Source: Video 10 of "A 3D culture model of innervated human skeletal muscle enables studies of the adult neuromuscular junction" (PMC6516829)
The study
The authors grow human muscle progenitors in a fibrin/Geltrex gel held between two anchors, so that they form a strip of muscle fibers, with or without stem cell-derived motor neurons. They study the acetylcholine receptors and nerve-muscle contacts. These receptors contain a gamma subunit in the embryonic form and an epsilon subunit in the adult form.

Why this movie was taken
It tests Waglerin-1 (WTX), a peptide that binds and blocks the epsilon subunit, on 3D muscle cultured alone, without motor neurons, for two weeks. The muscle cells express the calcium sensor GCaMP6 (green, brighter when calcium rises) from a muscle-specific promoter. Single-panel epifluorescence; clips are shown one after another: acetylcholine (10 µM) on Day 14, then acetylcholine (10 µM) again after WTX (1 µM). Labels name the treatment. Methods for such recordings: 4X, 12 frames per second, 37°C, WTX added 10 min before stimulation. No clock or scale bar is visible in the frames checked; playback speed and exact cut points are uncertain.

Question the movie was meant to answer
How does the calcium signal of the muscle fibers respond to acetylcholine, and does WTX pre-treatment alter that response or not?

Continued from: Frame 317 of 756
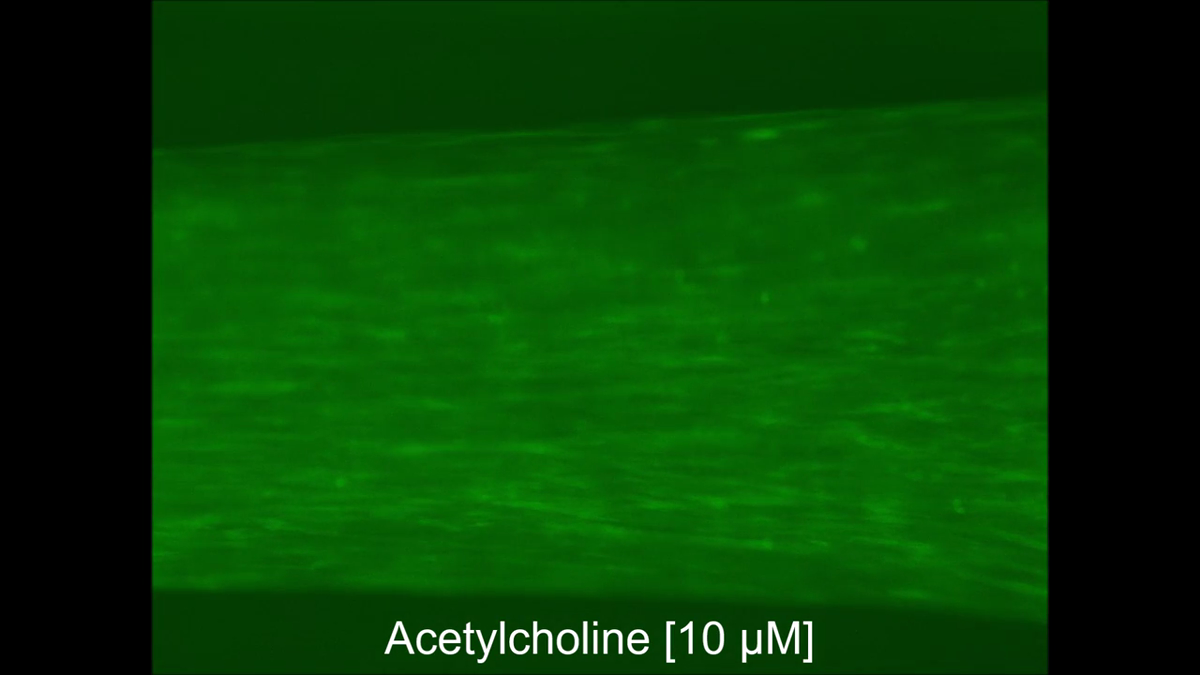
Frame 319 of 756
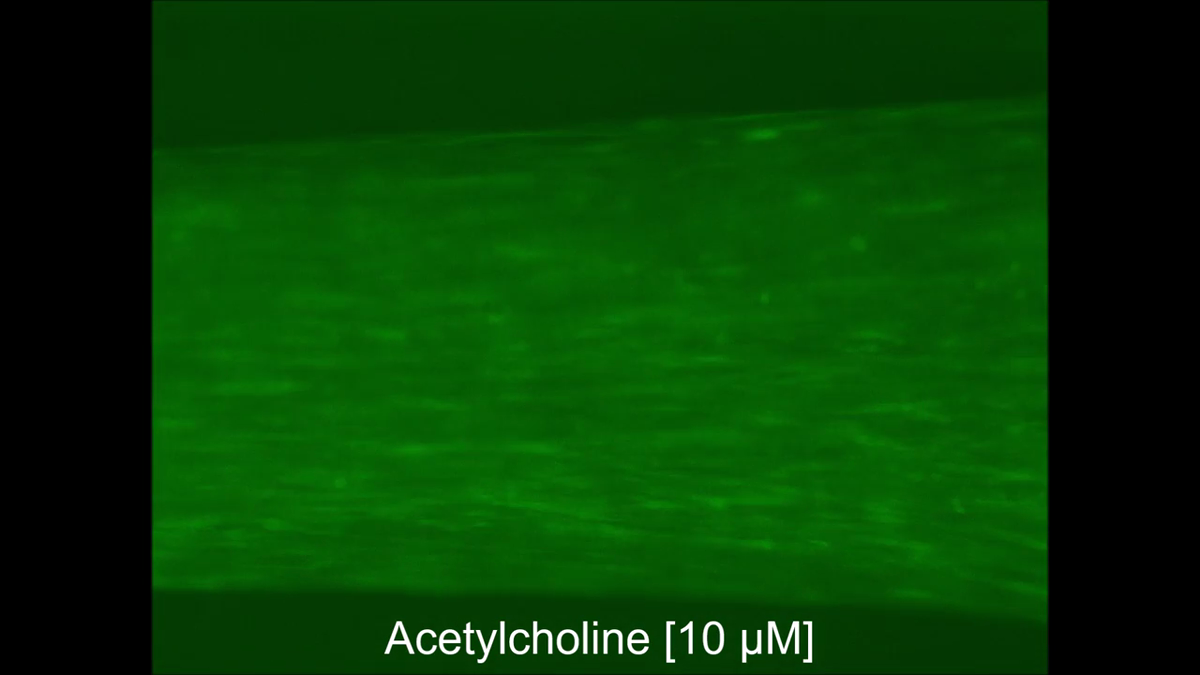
The fibers appear with clearly less calcium than two frames earlier: GCaMP6 falls by over a tenth of its remaining excess in a single step, in all parts of the strip, and does not recover from it within these frames. No fiber fires, and the embedded bodies keep their places along the fiber axis, so neither renewed contraction nor further re-lengthening is visible. A step this abrupt in every fiber at once should not be read as a sudden burst of SERCA uptake. More of the slow recovery has probably been left out of the recording here, with a change of exposure as the alternative.

The same fibers can still be recognized at low signal, so the dimness fits lower calcium in intact fibers rather than loss of fibers or of the sensor. About a fifth of the rise remains above the starting level, so the untreated response is large and mostly reversed, which says nothing more about whether gamma or epsilon receptors carried it.

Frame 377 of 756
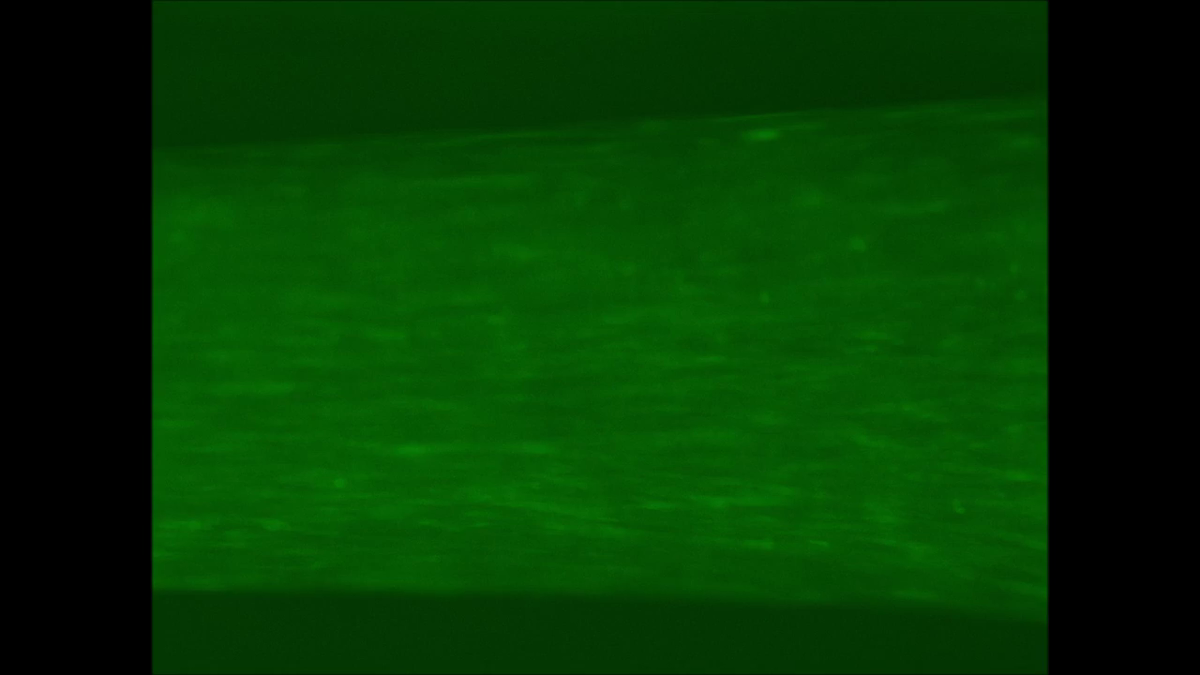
The fibers remain in the slow tail of their recovery: GCaMP6 dims slightly and gradually along the whole strip, no fiber fires, and the embedded bodies hold their places. A shared fade without movement fits SERCA slowly clearing calcium from already relaxed fibers, with a little under a fifth of the rise still present. Bleaching remains possible, since a fall this small and even cannot separate the two.

The acetylcholine label has gone by the current frame, but the fibers and bodies match those just before, so this is the same tissue. The frame may close the first recording or open the next, and it does not show whether WTX is present. If this strip is the one challenged again, it can serve as its own control, with similar fibers and sensor levels. WTX should not itself raise calcium, because it blocks receptors rather than opening them, so this quiet state says nothing yet about epsilon-containing receptors.

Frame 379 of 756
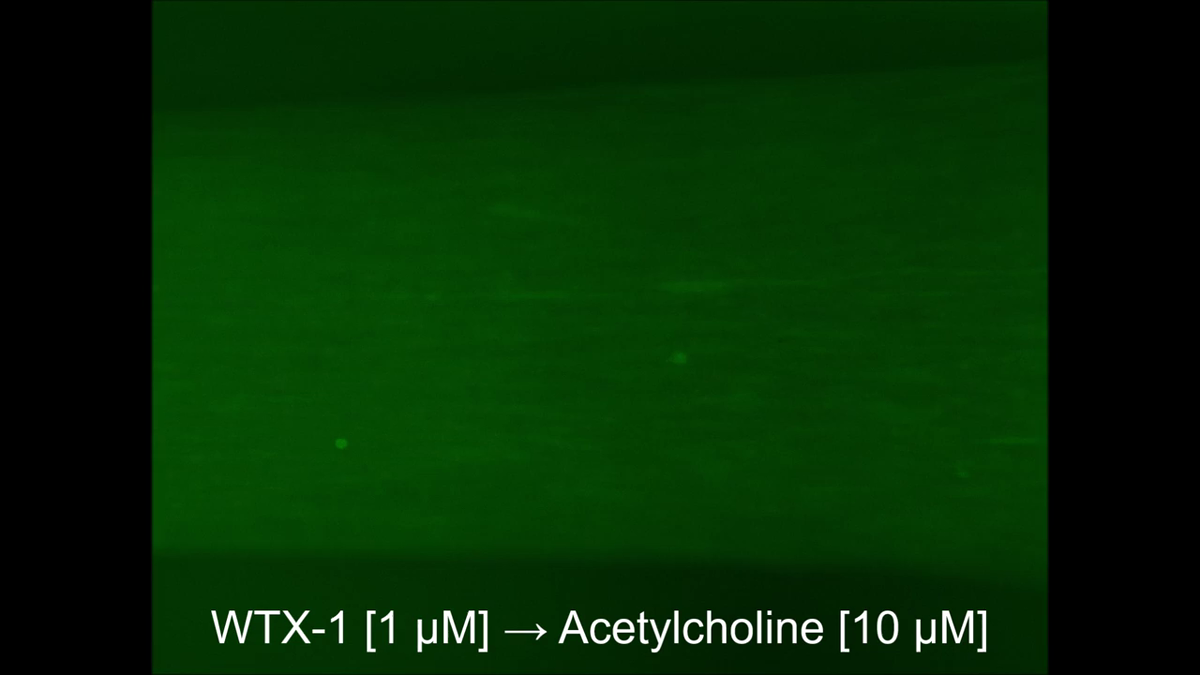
The fibers are now at rest in a new recording, after WTX and probably before acetylcholine has taken effect: GCaMP6 is faint and even, and no fiber stands out as firing. The abrupt dimming is a cut rather than calcium clearance, since the strip and its pattern of bodies shift in a single step and the bath darkens too. The unlabeled frame just before therefore closed the first clip.

The tissue is very probably the same strip, slightly repositioned: its fiber pattern overlays the earlier one after a shift of the field across the fiber axis, and the margins keep their taper. Its resting signal is as high as at the very start of the movie, so between the recordings the fibers cleared the remaining calcium without lasting loss of sensor signal.

By the stated protocol, WTX has had about 10 minutes to occupy any epsilon-containing receptors. Quiet fibers cannot reveal that block, because closed receptors carry no current either way. If gamma-containing receptors dominate, acetylcholine should still raise calcium strongly; a weakened rise would suggest an epsilon contribution, or lingering desensitization.

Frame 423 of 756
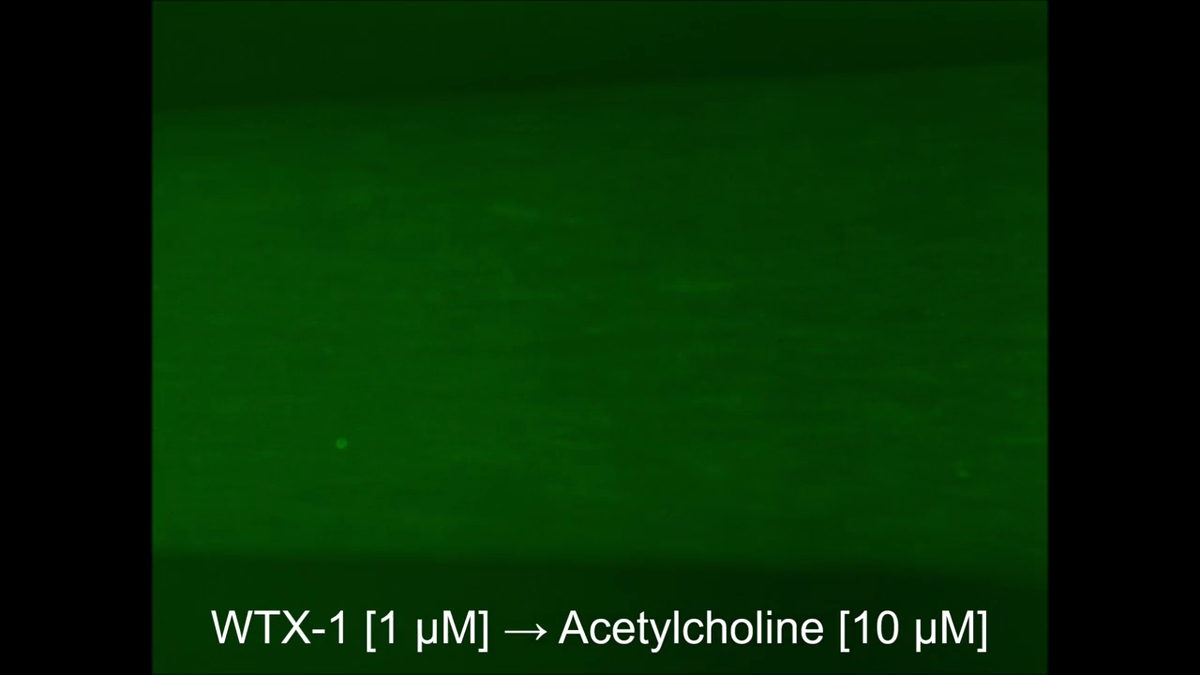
The fibers stay at rest after WTX: GCaMP6 remains faint and even along the strip, no fiber fires, and the margins and the clearest round body hold still, so neither calcium release nor contraction is visible. One other round body, in mid-strip, fades over about a dozen frames and does not recover. It could be a single cell whose calcium fell or that left the focal plane. The fine texture of the whole picture is lost over the same frames, so video compression may also have smoothed it away, although the clearest body stays unchanged.

This quiet stretch already outlasts the one before the untreated response. That delay should not be read as receptor block, because the moment acetylcholine was added is not shown and the cut points are uncertain. Most likely, an effective dose has not yet reached the receptors. The steady baseline does suggest that WTX itself neither excites the fibers nor leaves them overloaded with calcium, so a later tissue-wide rise could be credited to acetylcholine.

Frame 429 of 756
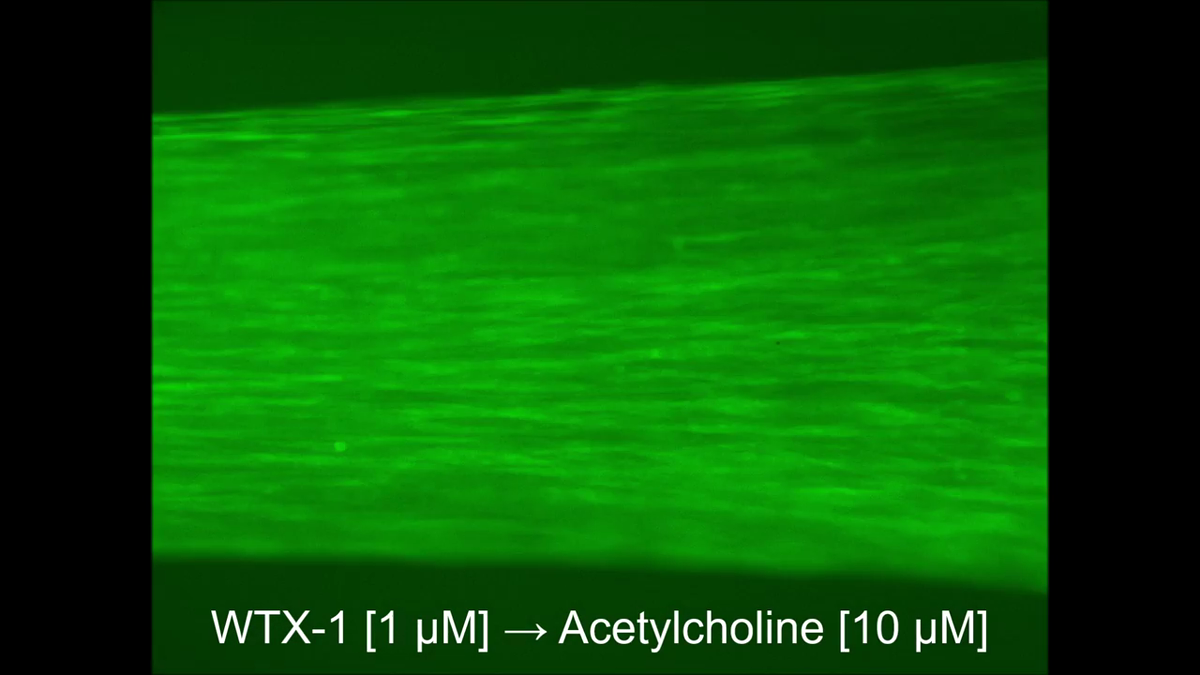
The fibers answer acetylcholine strongly despite WTX: cytosolic calcium rises along the whole visible strip. GCaMP6 is still at rest early in the interval, then climbs in steep steps to about half of the untreated peak rise, with only a weak rise in the bath. As in the untreated clip, fibers respond nearly together, with no visible wave front, so the longer quiet period was probably a matter of drug arrival. The clearest round body shifts only slightly, so contraction is not yet certain.

Many receptors therefore still open, most simply because they carry gamma rather than epsilon, as expected without nerve contact. This onset does not exclude a small epsilon contribution: a few unblocked receptors can trigger action potentials, and the peak may still lie ahead. WTX also binds human epsilon receptors less tightly than mouse ones, with a reported dissociation constant near 0.7 µM against about 0.01 µM (PMC8199771), so 1 µM may leave some of them free. The vigorous rise argues against lasting desensitization of this strip.

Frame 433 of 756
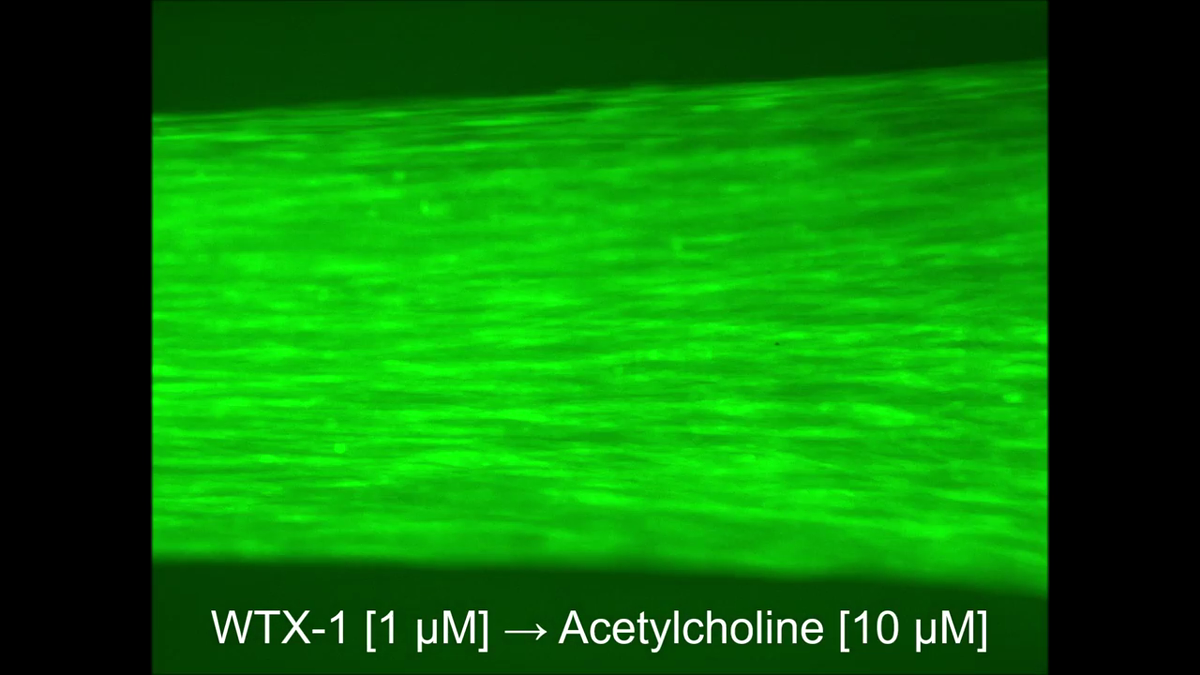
The fibers keep gaining calcium despite WTX. GCaMP6 brightens along the whole strip in large steps, slowing by the last frame, where the brightest fibers approach saturation and could hide a further rise. The bath barely changes, so release inside the fibers explains the signal better than brighter illumination.

The fibers reach this level within several frames of onset, at least as abruptly as in the untreated clip, though drug mixing and playback make exact rates unreliable. WTX has therefore not visibly slowed or weakened excitation, strengthening the view that WTX-insensitive, probably gamma-containing, receptors carry most of it. Saturation and action-potential amplification could still conceal a modest epsilon contribution.

The embedded bodies barely move along the fiber axis, so shortening is not evident. Contraction may lag calcium, or the anchors may hold the fibers nearly isometric.

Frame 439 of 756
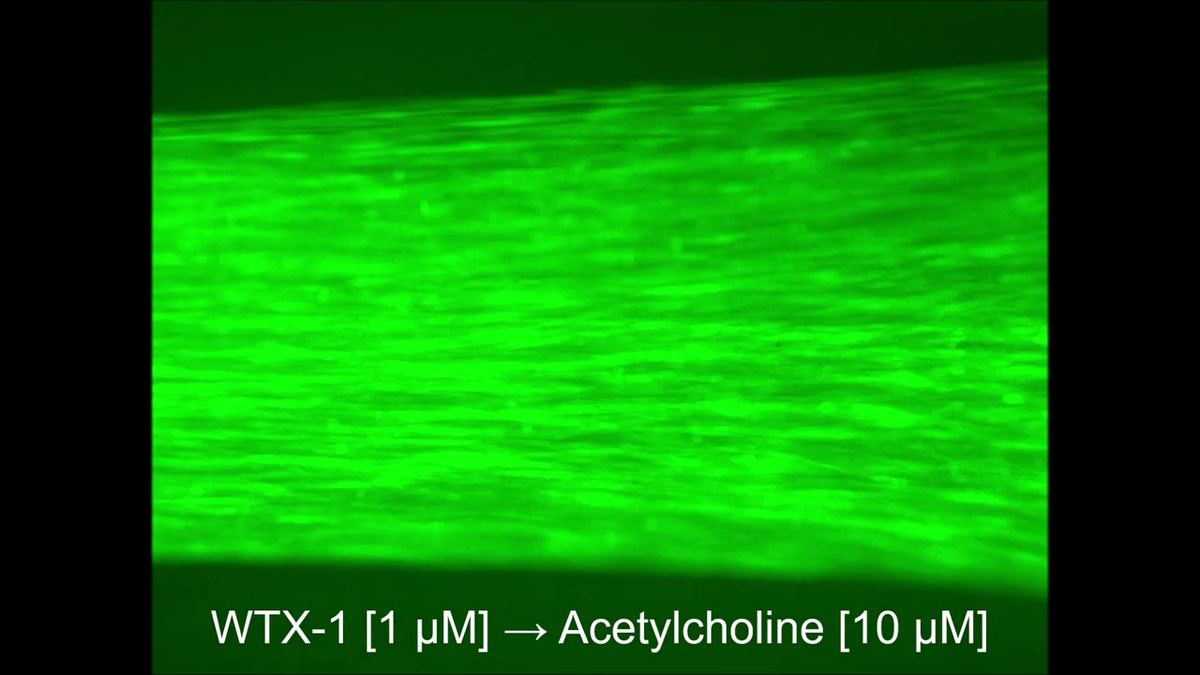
The fibers are still loading their cytosol with calcium despite WTX. GCaMP6 barely changes at first, steps up within one frame, then brightens only a little more, most strongly in the interior of the strip, while the bath stays almost constant. The initial hold comes from a repeated video frame and is not a physiological pause, so the underlying rise may be smooth. Release from the sarcoplasmic reticulum evidently still outpaces SERCA, as it did during the untreated climb.

Many interior fibers now approach saturation, so the slowing may belong to the display rather than the calcium. As much of the strip is already saturated as at the untreated peak, so the response is at least comparable. That further supports mainly WTX-insensitive, probably gamma-containing, receptors, although saturation prevents an exact ranking of the peaks.

The established round bodies and the margins nearly hold their positions, so shortening is at most slight. The untreated fibers had already begun to slide at a similar stage, so force may be developing later here, for a reason the movie does not show. A couple of small bodies newly stand out among the fibers; they may be cells responding late or coming into focus.

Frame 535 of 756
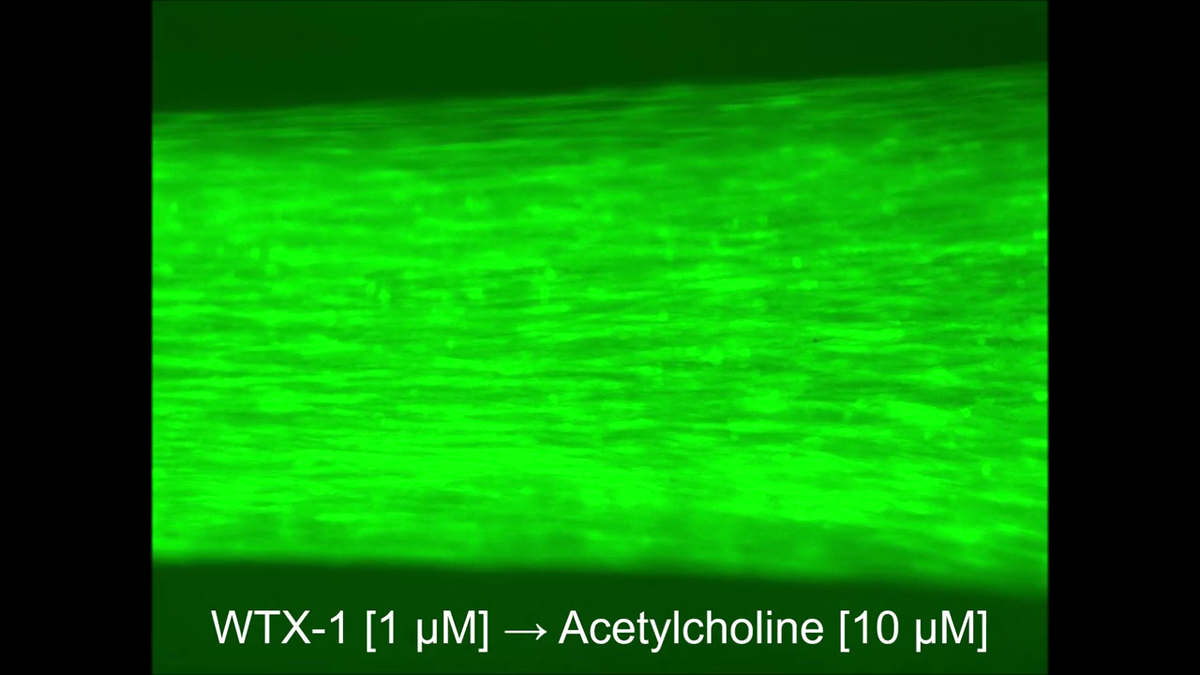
The fibers reach their peak calcium despite WTX, shorten clearly, and then start to recover, as they did untreated. GCaMP6 brightens further early in the interval to a plateau where many interior fibers are saturated, dips a little in the interior as the tissue slides fastest, partly regains that loss, and then dims, most clearly along the margins. The dip comes with abrupt movement and may reflect a change of focus or playback rather than calcium. The margins also faded first in the untreated clip, which fits earlier drug contact and desensitization in surface fibers, though thinner or defocused edges remain possible.

The whole fiber bed slides along its axis, about half as far again at one end of the field as at the other, and nearly stops by the end. The uneven travel compresses the tissue in view by about 2.5%, against roughly 2% untreated, so this is contraction on top of a shared displacement, lagging the calcium rise. Many round bodies also sharpen early, perhaps because shortening lifts them into focus.

The fibers therefore still couple calcium to force after WTX, and shortening, which sensor saturation cannot hide, is not visibly reduced. A prolonged, saturating response favors gamma-containing receptors as the main carriers, but a modest epsilon share could still be hidden.

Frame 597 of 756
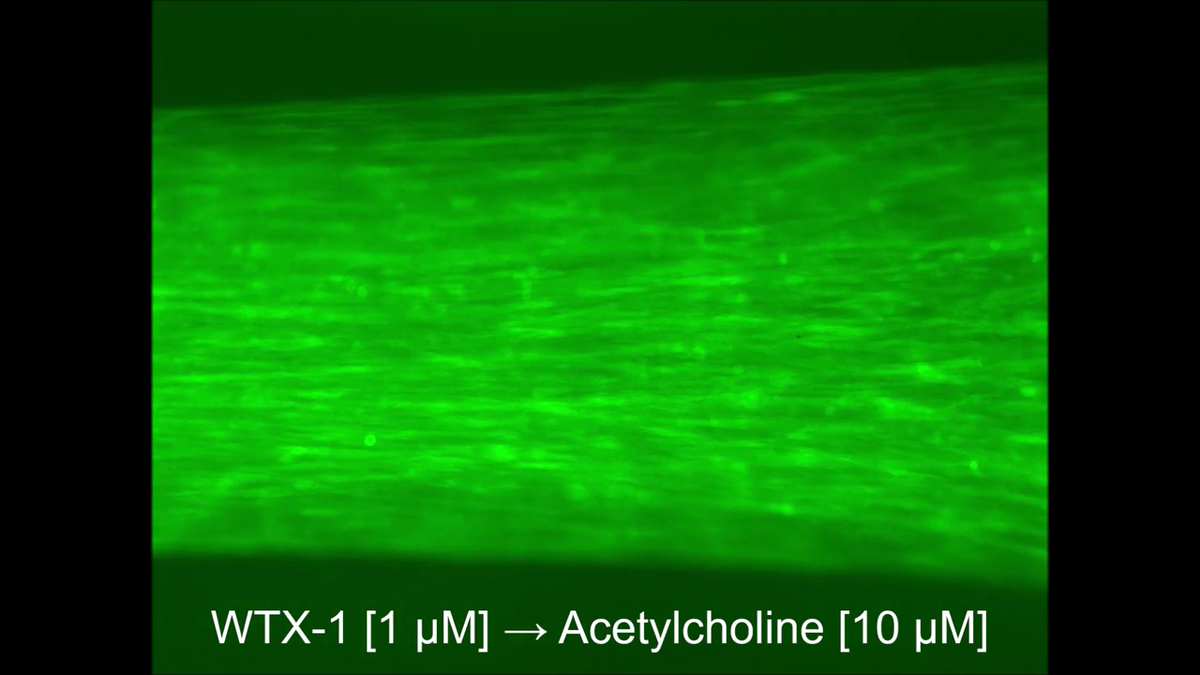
The fibers now clear calcium from the cytosol and probably relax, as they did in the untreated clip. GCaMP6 dims smoothly along the whole strip, with no renewed firing, and ends well below the plateau but above rest. Counted from onset, this decline falls at about the same stage as the untreated one, although uncertain playback limits the comparison. Waning drive, probably from receptor desensitization or sodium-channel inactivation, would let SERCA uptake win again.

Embedded bodies move along the fiber axis, farther at one end of the field than at the other, and the distance between them grows. This supports fiber re-lengthening over pure drift, and strengthens the view that calcium produced force after WTX. One round body near a margin stands out as nearby fibers fade; it may clear calcium slowly, but it was probably just masked by their brightness.

Blocking epsilon has therefore not visibly altered either rise or recovery, which favors gamma-containing receptors as the main carriers; saturation still hides any modest loss of peak.

